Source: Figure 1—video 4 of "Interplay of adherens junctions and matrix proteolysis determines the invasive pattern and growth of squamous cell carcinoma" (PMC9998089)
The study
The authors combine computer simulations (a cellular Potts model) with experiments on human squamous cell carcinoma to ask which cell and matrix properties affect how the cancer cells move into surrounding extracellular matrix.

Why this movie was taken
It is one of four movies from the opening, descriptive part of the study. Pieces of squamous cell carcinoma taken from patients (head and neck/oral; roughly 1 mm³) were embedded in a collagen I/Matrigel gel and filmed live. No genetic change or drug treatment is described. It is a single panel of greyscale phase contrast; there is no fluorescent marker, so brightness does not report any particular molecule or cell type. The methods give one image every 10 min for explants; many frames in the file are repeats, so file frame number is not a direct measure of time. No clock, scale bar or label is visible in the first and last frames, and the total duration is not stated.

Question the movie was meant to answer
How do the cells of the explant behave over time where the tissue meets the matrix, both individually and as a group?

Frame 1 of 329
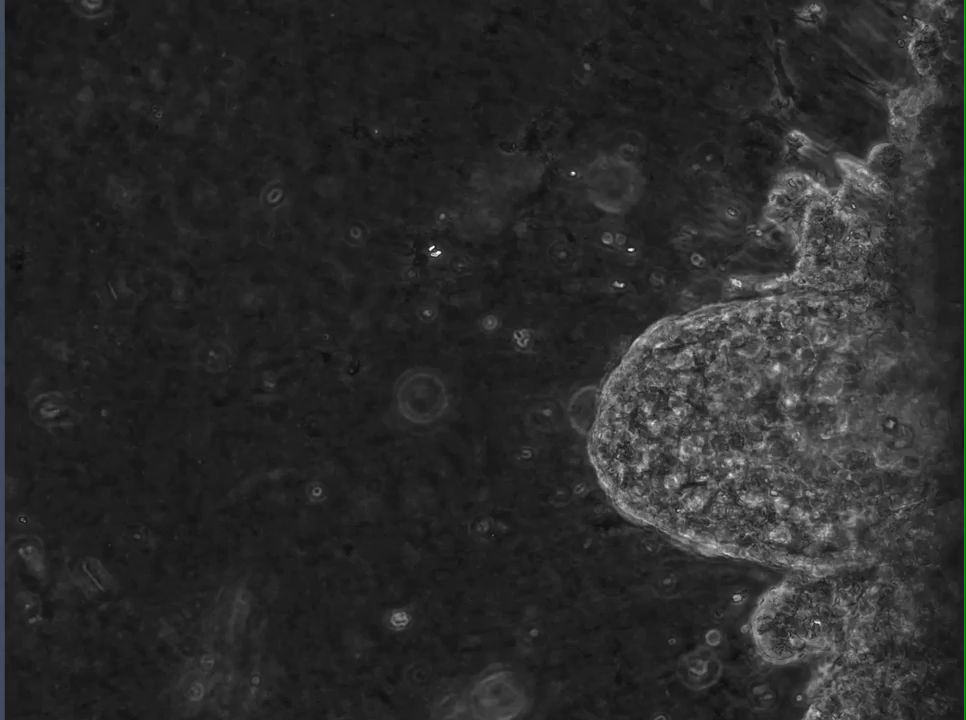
The carcinoma here meets its gel as a broad, blunt lobe of tightly packed cells, so at this point it faces the matrix as a cohesive group rather than as separate cells. The explant is a fragment of a patient's tumour, probably squamous cancer cells with some stromal cells such as fibroblasts, although phase contrast cannot tell them apart. Squamous cells usually hold together through cadherin junctions and desmosomes and grip matrix through integrins. To advance, they must push collagen I and Matrigel aside, pull on it with actomyosin, or cut it with proteases. The balance between cell-cell adhesion, matrix adhesion and matrix resistance should decide whether they spread as a bulge, a strand or single cells, and this margin lets us watch that.

The main lobe is crowded with granular, rounded cell outlines and bounded by a smooth, thin rim, which could be flattened cells, compacted matrix or both; its smoothness suggests tension along the edge. A smaller rounded lobe lies beside it. On the other flank the margin is ragged, with slender processes and streaks reaching into the gel, perhaps elongated cells or aligned fibres. Isolated round bodies in the gel may be shed cells or debris. One frame cannot show whether the lobe is advancing or whether its cells are moving.

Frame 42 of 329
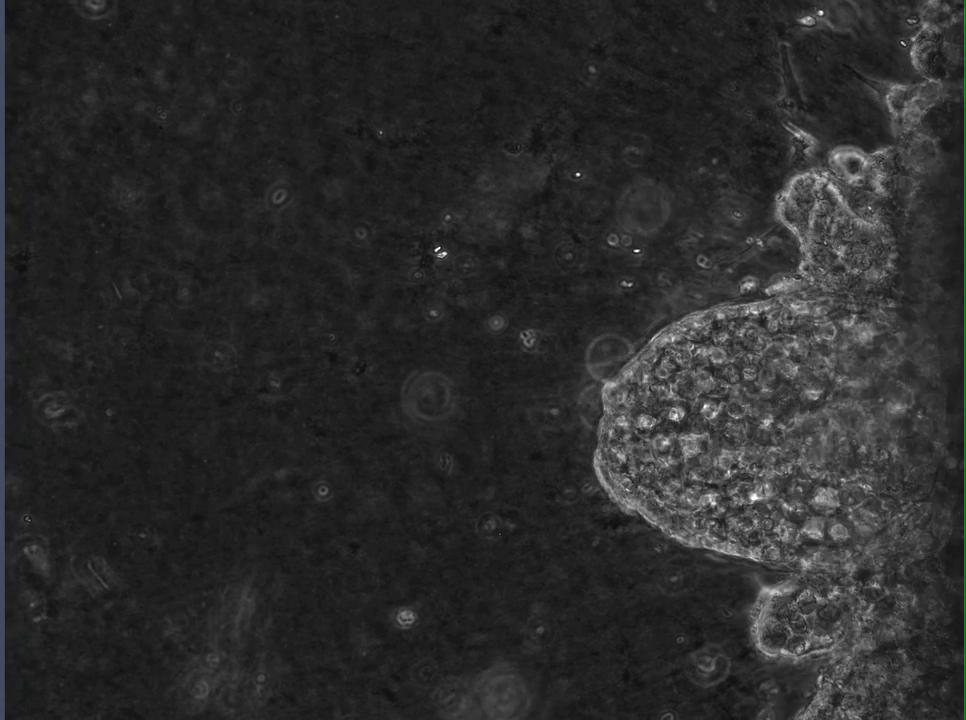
The cancer cells rearrange inside the lobe while the group holds its ground. Relative to landmarks in the gel, the blunt tip has made no clear advance, and the shoulder nearest the ragged flank has drawn in slightly, so the lobe tapers more. The pattern of rounded cell outlines inside changes with nearly every new image while the rim and the gel stay recognisable, so neighbours are really shifting past one another without breaking from the mass, in the plane or in depth. Such fluid-like mixing would need junctions that remodel while still holding, with the rim and gel probably confining the cells.

The smaller lobes on either side become smoother and more sharply outlined, consistent with cells tightening their contacts and surface tension rounding the clusters. On the ragged flank, an elongated bright cell beside the upper side lobe shortens into a large, bright-rimmed round body, perhaps a cell letting go of the matrix and rounding up. A thin process reaching from that side lobe into the gel was there from the start and simply persists; it could be a spindle-shaped stromal or tumour cell, or a fibre. The ring-like body beside the tip could be a shed cell or debris, so it is not evidence of escape.

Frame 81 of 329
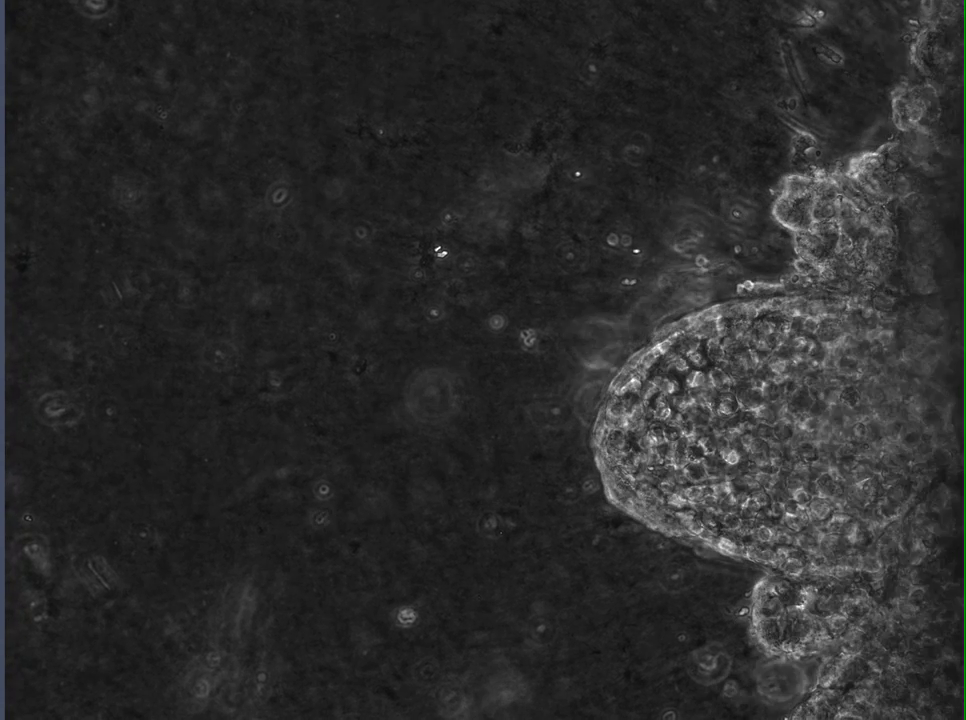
The carcinoma lobe is organising into an outer layer and a looser core while still barely advancing. The cells along its margin now form a smoother, more distinct band, and the small notch near the tip has been evened out. Just beneath, rounded cells stand apart with dark gaps between them, and their arrangement keeps changing. Edge cells probably flatten and grip the matrix through integrins, with actomyosin tension smoothing the contour, while core cells hold weaker contacts and exchange neighbours. In squamous epithelia, matrix-contacting cells often keep a basal character, but phase contrast cannot show that here. The gel keeps the same sharpness, so the layering is unlikely to be a focus effect.

Beside the upper side lobe, the bright-rimmed round cell flattens and is taken into the lobe's top, so a body that stood apart joins the group. In the cleft below, a small round body and an adjacent ledge become one short finger, perhaps a cell joining or extending from the margin. The thin process near that lobe lasts through most of the interval and then fades from view. The ring beside the tip loses its outline as hazy streaks spread along the shoulder, probably cells in another plane; no cell clearly escapes.

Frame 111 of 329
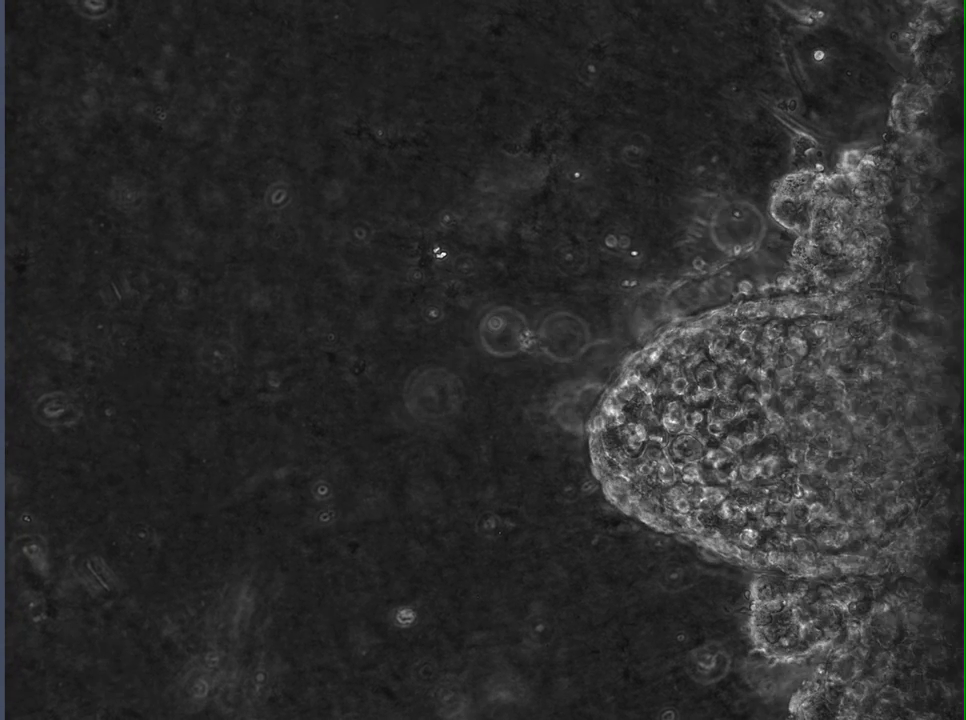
Single cells now seem to be leaving the tumour margin while the main group stays put. Two large, blurred ring-shaped bodies emerge from the haze beside the shoulder. The leading one moves steadily away from the lobe, with the second behind it and a faint trail back toward the margin, while neighbouring bodies in the gel stay still. This favours out-of-focus cells crawling through another plane over deformed matrix as the source of the earlier haze there, although passive drift remains possible. Phase contrast cannot tell whether they are cancer or stromal cells. Such movement would need weak attachment to neighbours plus traction or squeezing through the gel. Another such ring comes and goes beside the upper side lobe.

The lobe itself barely advances; its core cells keep rearranging behind an intact rim. The short finger in the cleft breaks down into small rounded bodies, so it was not a lasting strand. Near the ragged flank, an oval cell becomes bright and round, perhaps dividing, detaching or dying.

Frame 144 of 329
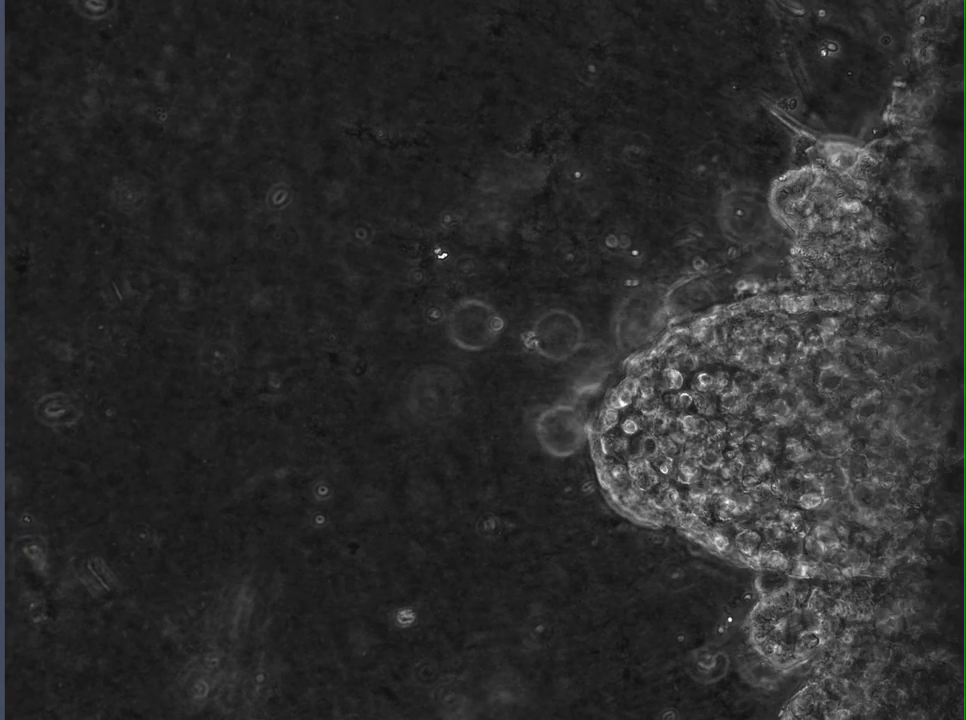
One cell leaves the tumour and then halts, while the other round bodies stay close to the margin. The leading ring keeps moving outward at an almost even pace until about frame 126, adding roughly one and a half core-cell widths, and then stops abruptly; debris beside it does not move, so drift is not the cause. Its companion shifts slightly and settles too. A steady run that ends suddenly fits a cell crawling through another plane and then losing grip or meeting tighter matrix, although its rounded, defocused image shows no protrusions. Beside the tip, haze and streaks resolve late into a new ring against the rim, and fainter rings sit along the shoulder.

The lobe still does not advance, while its core cells change neighbours and brightly rounded ones come and go, perhaps some of them dividing. A continuous cell row lines the upper shoulder, strengthening the case for a cohesive outer layer. The upper side lobe's ragged top draws into a smooth cap with concave edges meeting slender strands, suggesting tension. Near the ragged flank, the small bright cell stays round for most of the interval and then, late, pushes out an extension, which favours respreading over death.

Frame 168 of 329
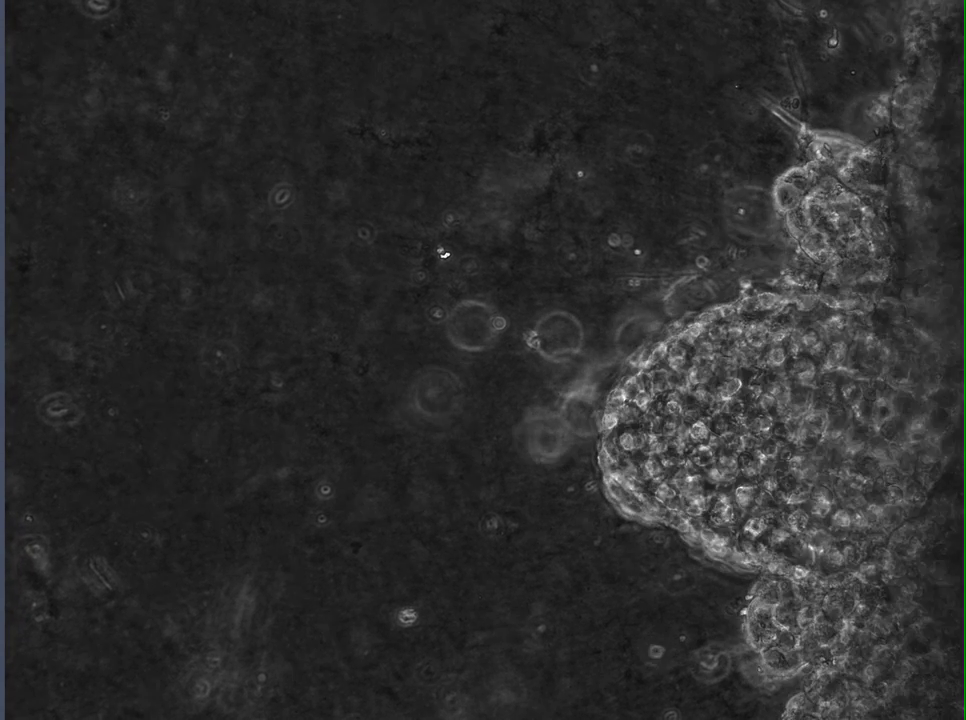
The tumour lobe stays cohesive and confined while its core keeps reorganising; allowing for slight field drift, its tip gains no ground. Core cells repeatedly change neighbours, and by the end they pack more evenly, with fewer of the dark gaps that had separated them near the tip. Individual cells turn bright and round, then fade from view, but no clear daughter pair confirms division. This probably reflects weak, quickly renewed contacts inside a stiffer, matrix-gripping rim, so internal motion is not converted into advance.

Near the ragged flank, the small cell that had rounded up becomes two-lobed, then elongates and shifts, still moving at the end. It is therefore alive, and its small size and changeable shape suggest an amoeboid cell, perhaps an immune or stromal one, though a division within the two-lobed stage cannot be excluded.

The ring at the tip shifts slightly outward and blurs as another appears between it and the rim. The farther pair stays put. The upper side lobe rounds into distinct cells beneath a taut oblique cap still joined to the slender strands. The lower side lobe now lies broadly against the main lobe, and the notch between them has become shallower.

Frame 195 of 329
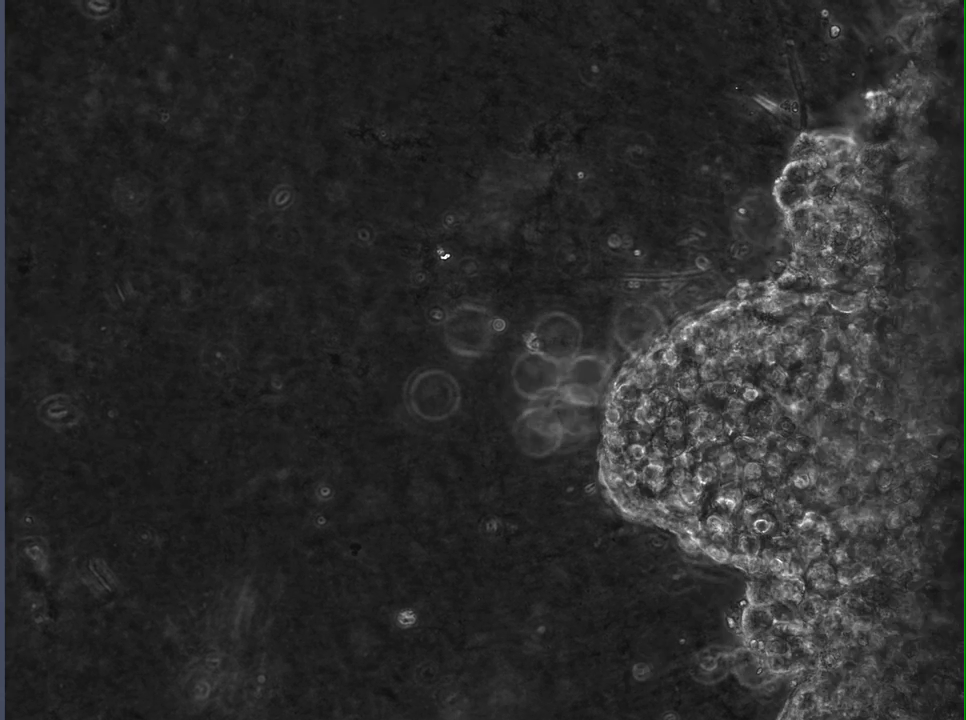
The tumour group still holds its tip while its core keeps mixing, and more round bodies gather just outside. The haze there resolves into a cluster of about four touching rings, most clearly late in the interval, while the farther pair stays put and the outlying ring only sharpens. This is local accumulation, not outward migration. They are probably loosely attached or extruded cells. The sharp rings share one diameter, about twice a core cell, which fits cells of similar size lying at similar depth outside the focal plane better than swollen blebs of varied size.

Inside the lobe, cells still change neighbours and dark gaps reopen, so the more even packing I noted was temporary. One core cell near the lower flank rounds up brightly, stays so for a while, then looks smaller; no daughter pair is visible, so death is as plausible as mitosis. The lower side lobe and main lobe press together, and the notch between them keeps filling, so the tumour gains ground there by joining rather than by extending its tip.

The upper side lobe loses its broad, oblique cap, becoming narrower and blunter as the attached strands fade; a cap cell may have rounded or left the focal plane. On the ragged flank, the small changeable cell keeps moving.

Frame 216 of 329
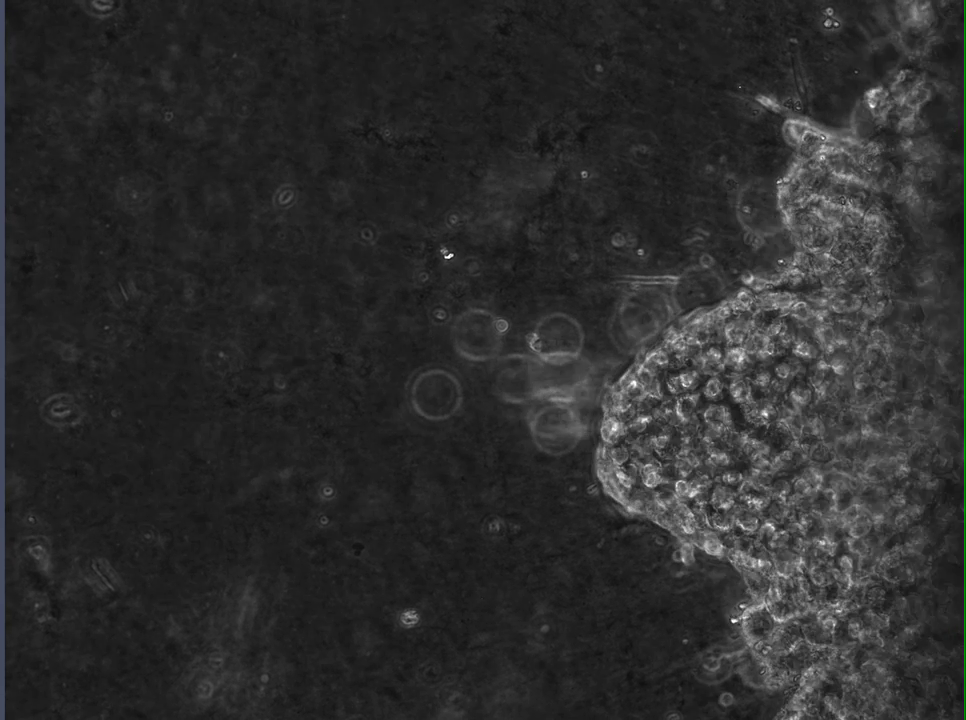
The upper side lobe reaches out toward its strand again, while the main lobe mixes internally and its tip gains almost no ground. Its blunt top first lifts at the outer corner, then draws out into an oblique, bright-edged body that meets the bright strand, and the rounded cells along that flank lose their clear outlines. The earlier loss of the cap was therefore temporary. This could be one elongated cell spreading between lobe and strand, or contraction of the lobe's edge through fibres. Gel marks beside this flank creep only slightly toward the tumour, without visible tightening and slackening, so any pull is weak and steady.

In the main lobe, the bright round core cell fades without a visible daughter pair, neighbours keep changing places, and a dark cleft opens centrally by the end, suggesting weak contacts between core cells. A small rounded bud appears on the lower rim midway and persists, perhaps an extruding cell or a bleb. The notch above the lower side lobe continues to fill.

Outside the tip, the ring cluster blurs as rings along the shoulder sharpen; the outer pair stays put. Loose bodies still accumulate or change depth locally, without clear invasion.

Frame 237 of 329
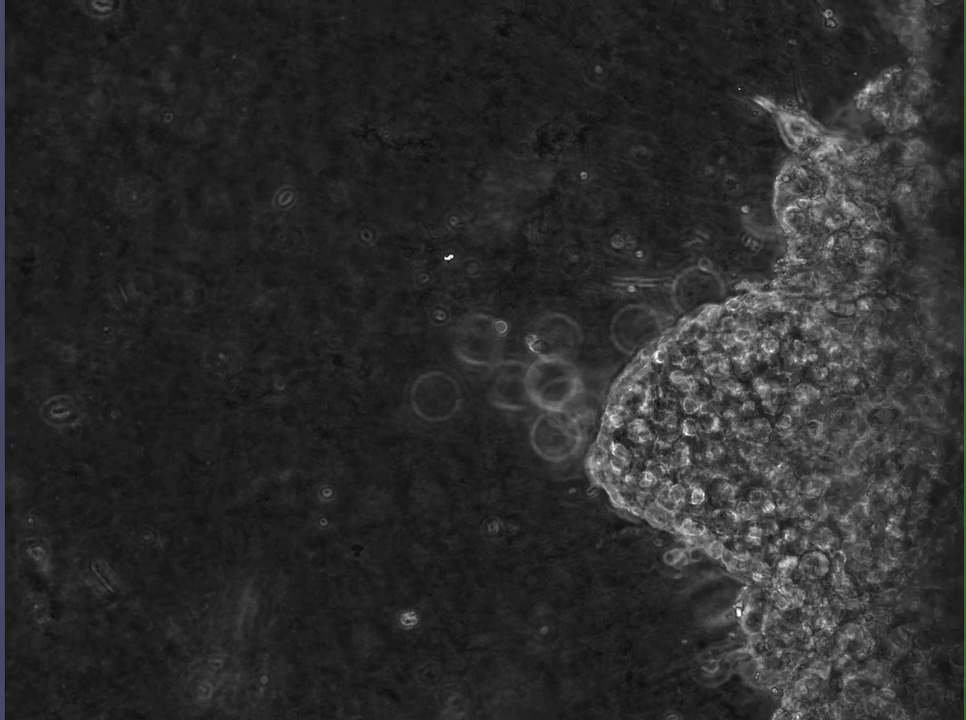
The tumour group edges outward slightly at its tip, still as a cohesive front. Against bodies in the gel that barely move, the lower part of the tip gains roughly half a cell width and becomes more pointed, while the rim stays continuous. Pressure from the crowded core or traction by rim cells could cause this, but so small a gain may not last. On the lower flank, the boundary that had separated the side lobe from the main lobe is no longer distinct, so the two now form one mass and the notch between them is shallower. Behind the rim, the central cleft closes and smaller gaps open elsewhere, so loose contacts keep shifting. One core cell near the lower flank becomes a bright ring, enlarges, then shrinks to an irregular outline; mitotic rounding or swelling before death both fit, as no clear daughter pair appears.

At the top of the upper side lobe, the oblique body narrows into a teardrop with a dark centre, its tip joined to the bright strand. It is probably one elongated cell anchored there, while rounded cells bulge below it. The rings near the tip and shoulder sharpen without moving away, and the bud on the lower rim persists. A hazy fan appears in the lower cleft, possibly cells in another plane; there is still no clear single-cell invasion in this interval.

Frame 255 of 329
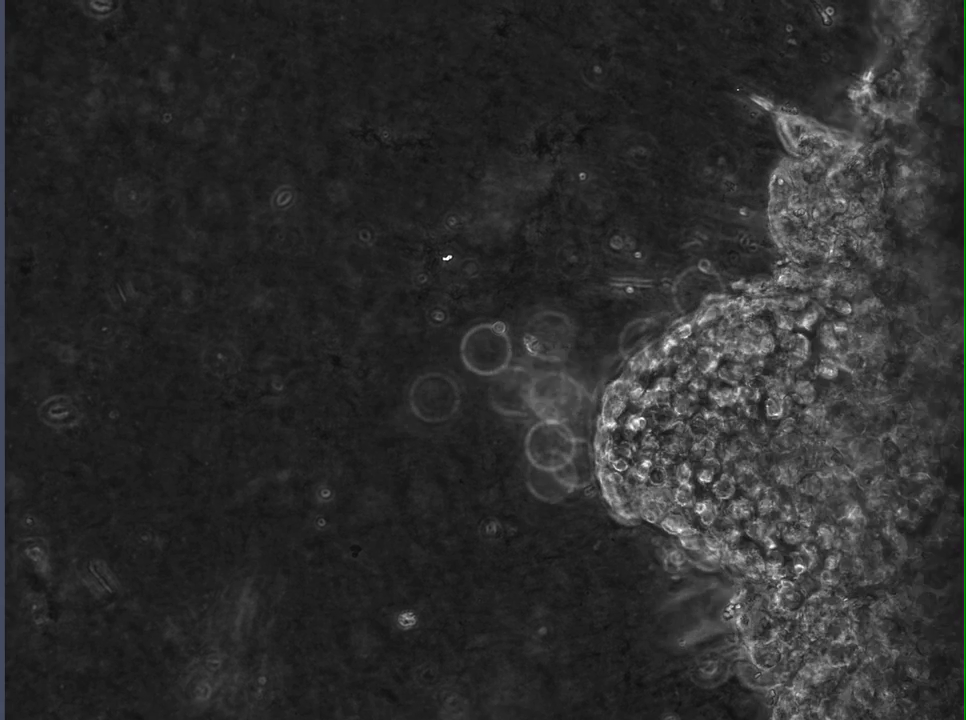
The cohesive front gives back the small gain I described, so that tip was a fluctuation in edge shape rather than a step of invasion. Against still bodies in the gel, the point draws in by roughly half a cell width around mid-interval, leaving a blunt, rounded front. The rim stays unbroken. Tension along it, probably from actomyosin, could flatten a local bulge if the cells there lack firm grip on the matrix. Behind it, core cells keep changing neighbours, with brightly outlined ones and dark gaps reappearing near the tip and lower flank.

A further ring appears beside the retracted front. Farther out, the ring that led the earlier excursion sharpens and shifts a little back toward the lobe, so it has become mobile again without going deeper into the gel. The upper side lobe becomes a smoother dome, its rounded cells less distinct, beneath a broader oblique cap still attached to the strand; the cap is probably the same elongated cell spreading, although tension along it would look alike. The lower-rim bud blurs without clearly detaching, and the hazy fan in the lower cleft persists.

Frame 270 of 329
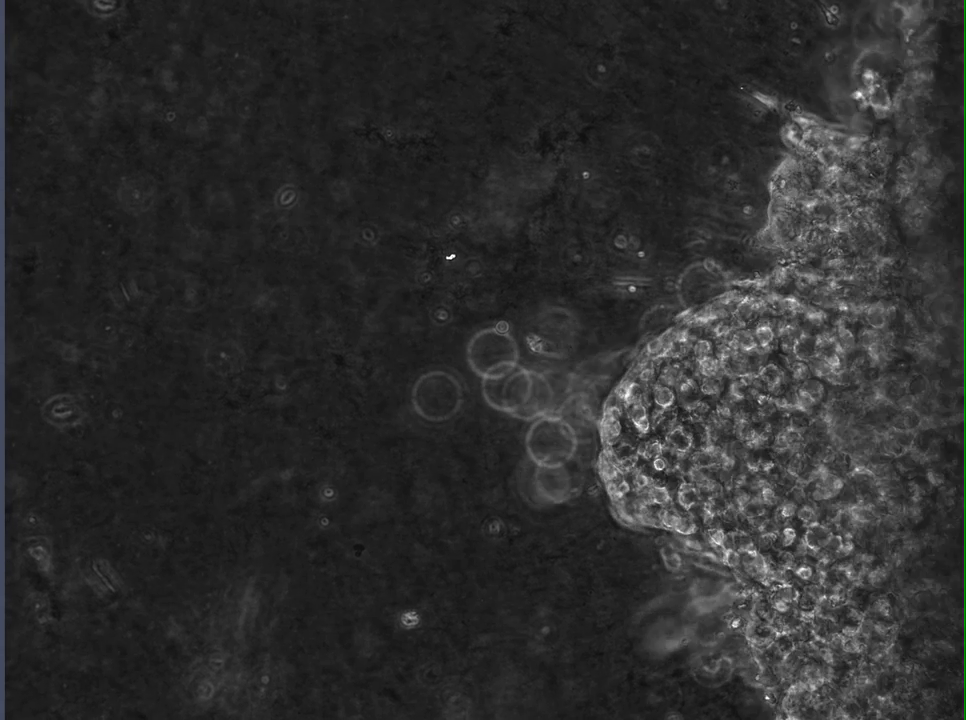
The tip neither advances nor retreats: once small field drift is allowed for, the rim there stays blunt and unbroken, so edge tension and matrix resistance may still balance any outward push. Behind it the core stays fluid. Cells just inside the tip rearrange around dark gaps; two become large and brightly outlined midway, then lose that brightness, and a small bright ring remains nearby. Rounding, swelling or death would fit, and no daughter pair is clear. Deeper cells now pack more evenly, as they have briefly before.

The side margins do move. The upper side lobe loses its smooth dome: its cap flattens, its flank becomes uneven and its base spreads outward toward the main shoulder, so the upper cleft has begun to fill as the lower one has. Cells are probably spreading along the inward-curving edge between the lobes. The lower side lobe shows more distinct round cells, while the hazy fan in its cleft broadens and starts to gather into a rounded patch, more like out-of-focus cells than strained matrix. Rings off the tip sharpen into a chain without dispersing, so invasion away from this front remains unsupported.

